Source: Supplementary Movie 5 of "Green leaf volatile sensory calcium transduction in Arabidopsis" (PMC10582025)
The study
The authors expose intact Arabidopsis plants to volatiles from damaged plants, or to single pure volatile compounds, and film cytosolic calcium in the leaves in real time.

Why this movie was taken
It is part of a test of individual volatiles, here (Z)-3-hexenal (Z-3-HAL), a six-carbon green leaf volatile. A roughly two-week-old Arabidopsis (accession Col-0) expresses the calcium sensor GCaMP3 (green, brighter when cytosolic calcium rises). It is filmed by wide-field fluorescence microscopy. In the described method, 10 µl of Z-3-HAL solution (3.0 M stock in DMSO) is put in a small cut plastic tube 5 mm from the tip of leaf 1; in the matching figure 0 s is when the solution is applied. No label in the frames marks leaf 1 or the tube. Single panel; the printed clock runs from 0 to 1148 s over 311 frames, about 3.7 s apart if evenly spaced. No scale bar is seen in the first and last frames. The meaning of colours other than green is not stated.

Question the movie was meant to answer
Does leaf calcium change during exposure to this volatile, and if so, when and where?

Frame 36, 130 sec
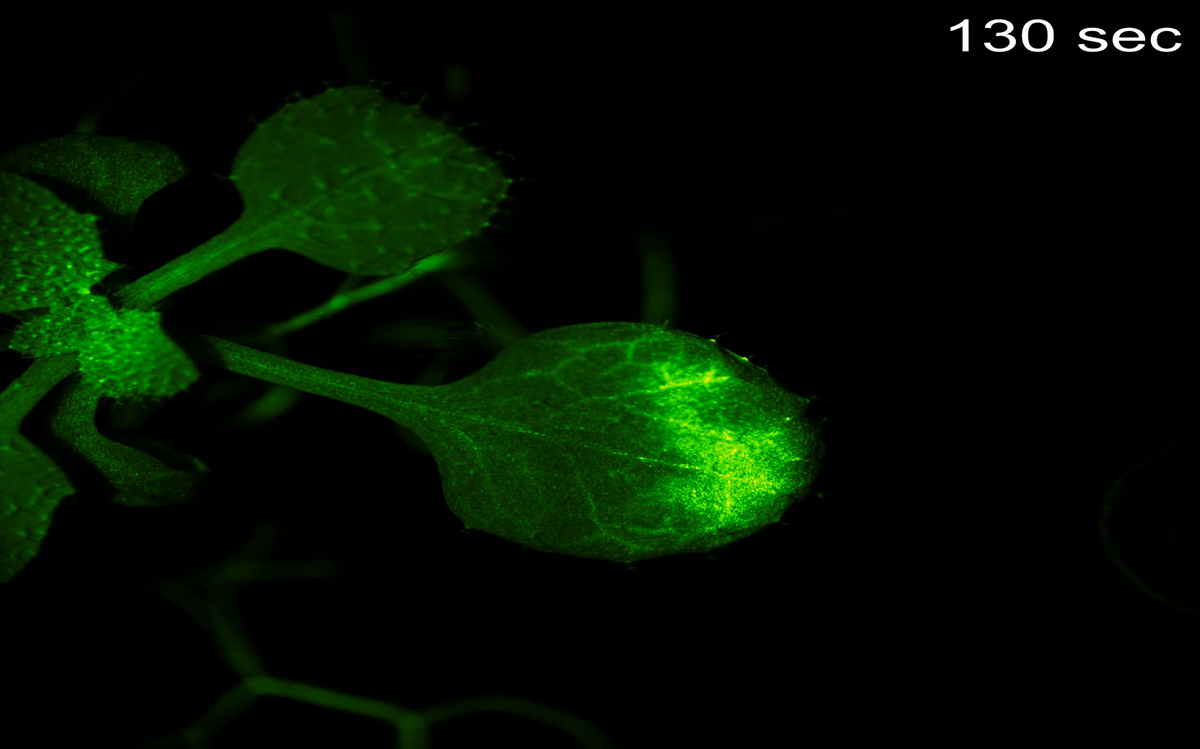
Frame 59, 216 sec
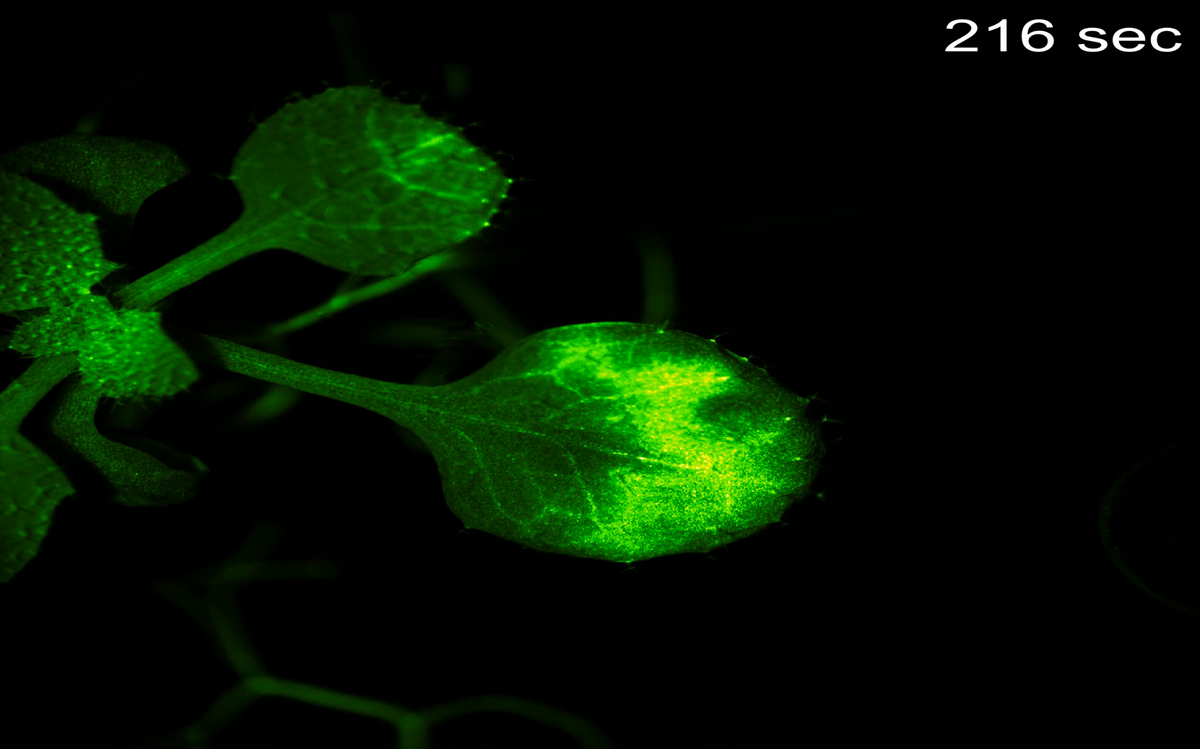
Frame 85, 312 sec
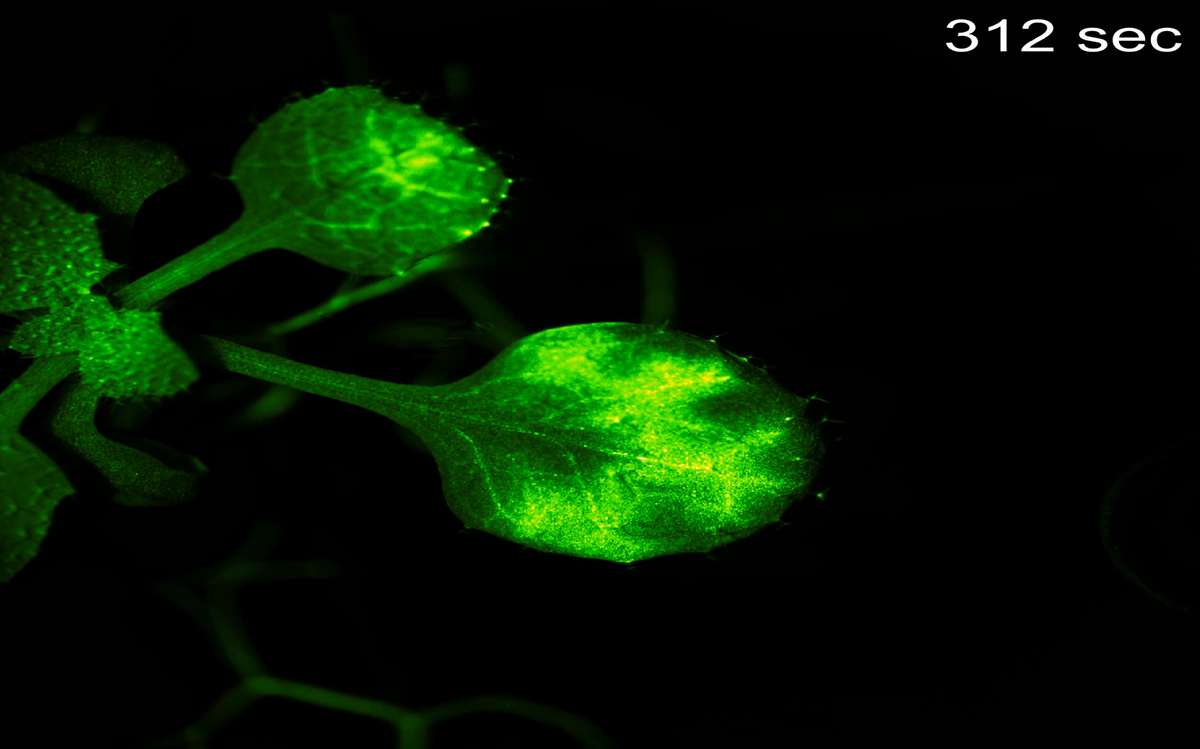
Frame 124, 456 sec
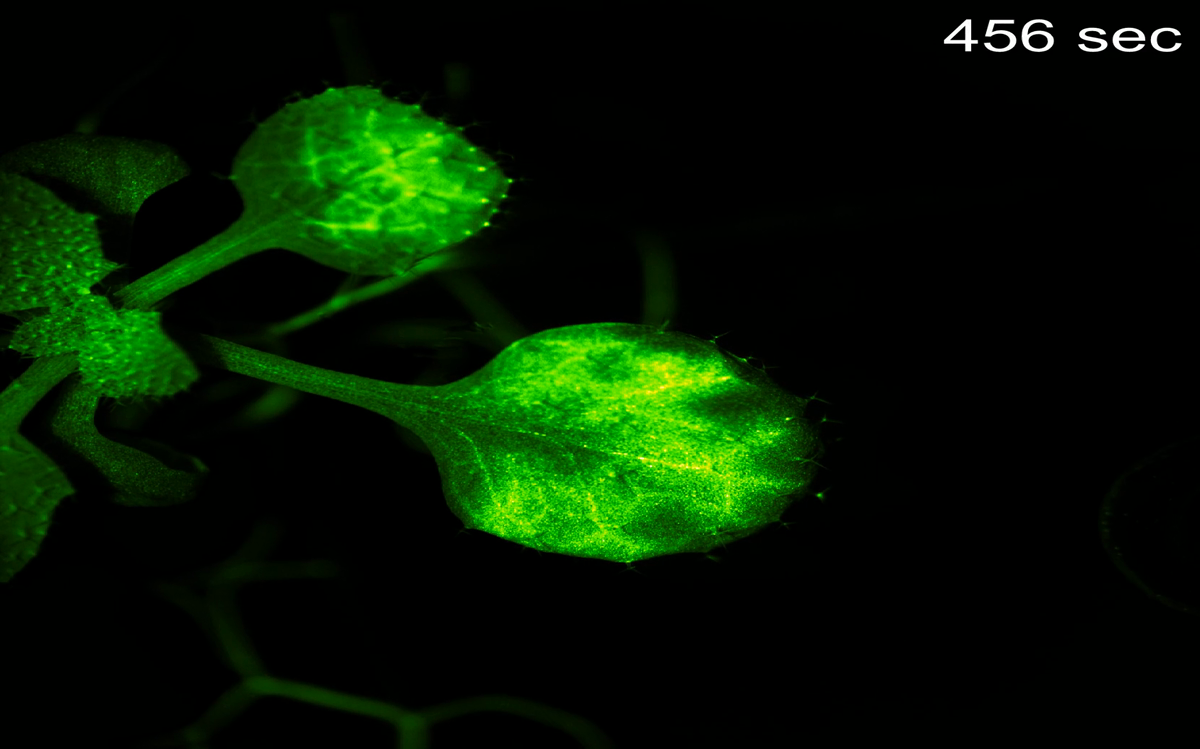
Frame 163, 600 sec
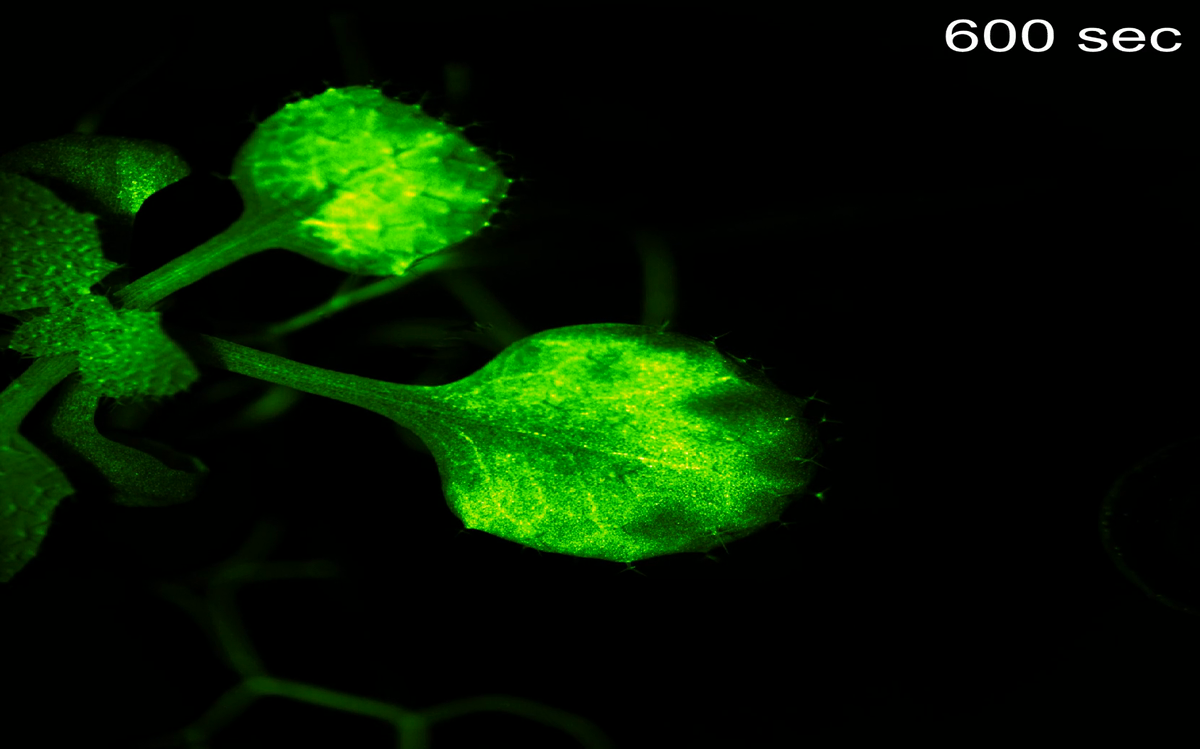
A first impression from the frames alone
The calcium response lasts longer the farther the tissue is from the leaf tip. Seen: the tip rises by about 44 s, is past its peak by 216 s and dims through 312 s. Mid-blade rises from about 216 s and stays high until about 690-834 s. The basal midrib region rises from about 600 s and is still raised at 1148 s. So the on-front and the off-front move at different speeds, and the active zone widens from a distal band to most of the blade. Known: calcium channels can inactivate, and pumps can be stimulated by high calcium. Inference: a steep, high vapour dose near the source may give a strong, quickly terminated response, while a slow, low dose gives a weak, prolonged one, so duration could encode dose. Tip cells may instead clear calcium faster because of leaf age gradients, or injury may cut the response short.

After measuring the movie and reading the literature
In one leaf, tip calcium signal fades first
In one filmed leaf exposed to a damage-signal vapour near its tip, the calcium signal at the tip starts first and fades after about 8 minutes, while tissue nearer the stalk starts later and stays raised longer; a neighbouring leaf and other movies do not clearly repeat this, and the paper already plots the average tip, middle and base curves.

The limits come first. Nothing here moves the source, varies dose to full recovery or tests cell viability, so cause is untested, and the graded pattern is measured in one leaf.

In that leaf it is real. Calcium rises first at the tip, and the tip also falls first. Of 13 columns along the blade, 8 fall to half-maximum, with widths growing at every step from 467 s at the tip to 858 s in mid-blade; the 5 basal columns have not ended when the film stops. Among early-responding blocks, 61 of 74 in the distal quarter end within 600 s, against 58 of 204, 25 of 176 and 5 of 37 further back. The off-front moves at about half the on-front speed. After aligning onsets, the tip has lost more than half its signal by 550 s while most of the blade has not. Drift, bleaching and the colour table do not explain it. However, the trend weakens at a 70% threshold (rho 0.25), and at 80% is no longer ordered.

It does not repeat cleanly. In the second leaf the widths shorten slightly from tip to middle (666 to 585 s) before the unfinished base. Of five other movies, none is a clear repeat: the isolated leaf shows a weak trend, the mesophyll line shows none, and three barely decline.

The offered meaning, that dose sets duration, is not supported. Distant tissue is not weaker, peak height does not predict duration, and the second leaf, farther from the source, does not last longer at matched onset. Distance is only a proxy for dose, so this weakens the idea without excluding it.

My preferred inference is ordered arrival plus early ending in some exposed distal tissue, by desensitisation or injury, with late basal signal partly from veins, petiole and slow epidermis. Distal patches end near baseline, 11% below it. Early tip ending must vary: Fig. 4c has a flat mean tip signal to 600 s, and the mean tip in Fig. 3c never falls to half within 1200 s.

The source paper is the nearest known result. Fig. 3c already plots tip decline, a mid-leaf peak and a basal plateau in ten plants, and Fig. 6e shows a falling tip beside a rising base in mesophyll. The text describes arrival and persistence, not unequal durations. What is left is an off-front measured in one leaf. The deciding test is a source at the leaf base, with a dose series filmed to recovery.

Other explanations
1) Dose sets duration (near = strong and brief, far = weak and long): about 0.15. For: within-leaf order; Fig. 5a at 0.5-1 M still rises or holds at 600 s while 3 M has flattened. Against: peak vs distance rho -0.01 and peak vs duration rho 0.001; second leaf at matched onset is not longer (onset 150-250 s: 655 vs 689 s; 250-350 s: 636 vs 825 s; 350-450 s: 533 s vs not ended); second leaf's near bins (889-952 px from the tube) end at 823 s while first-leaf base (707-805 px) does not; 0.25 M gives a small early peak then decline. Distance is only a proxy for dose, so not excluded. 2) Intrinsic tip-to-base age gradient: about 0.15. For: late basal signal in both leaves. Against: second leaf is not graded (666->585 s tip inward), mesophyll lamina not graded. Tip position and source side are confounded. 3) Plant-to-plant or patch variation that happens to order along one leaf: about 0.15. For: 0 of 5 clear repeats, patchy blocks, threshold dependence. Against: Fig. 3c means keep a tip-falls, base-holds order (N=10). 4) Artefact: about 0.05; drift <=0.5 px, crown 47->52, green-only and absolute-threshold agree; slight tilt or focus change not excluded.

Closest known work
PMC10582025 (opened; the source, and nearest): same tip/mid/base curves plotted, N=10; what is left is only the half-width and off-front measurement in one leaf. PMC13323021 (passages opened): calcium along the midvein of receiver leaves exposed to volatiles from insect-damaged plants; no tip-base duration comparison in the passages read. PMC9586480 (passages opened): wound calcium waves from diffusing amino acids; different stimulus, no matching duration gradient in the passages read. Not opened, abstract openings only: PMC12944216 (chitin calcium in moss), PMC10511701 (touch calcium from leaf tip to petiole).

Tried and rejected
Second leaf as a repeat: my first reading said same direction; the column test shows it is not graded. Movie 7 as a repeat: downgraded to a weak trend. Movie 9 as a repeat: fails. Distance to the tube as sole predictor. Peak height as predictor of duration (rho 0.001). Midrib-only origin (lamina rho 0.52). Drift, bleaching, lookup table. Uncensored-only blocks gave rho 0.21, biased by dropping long basal responses. Searches for a duration gradient found no closer match. A check failed on a code error and was rerun as a check.

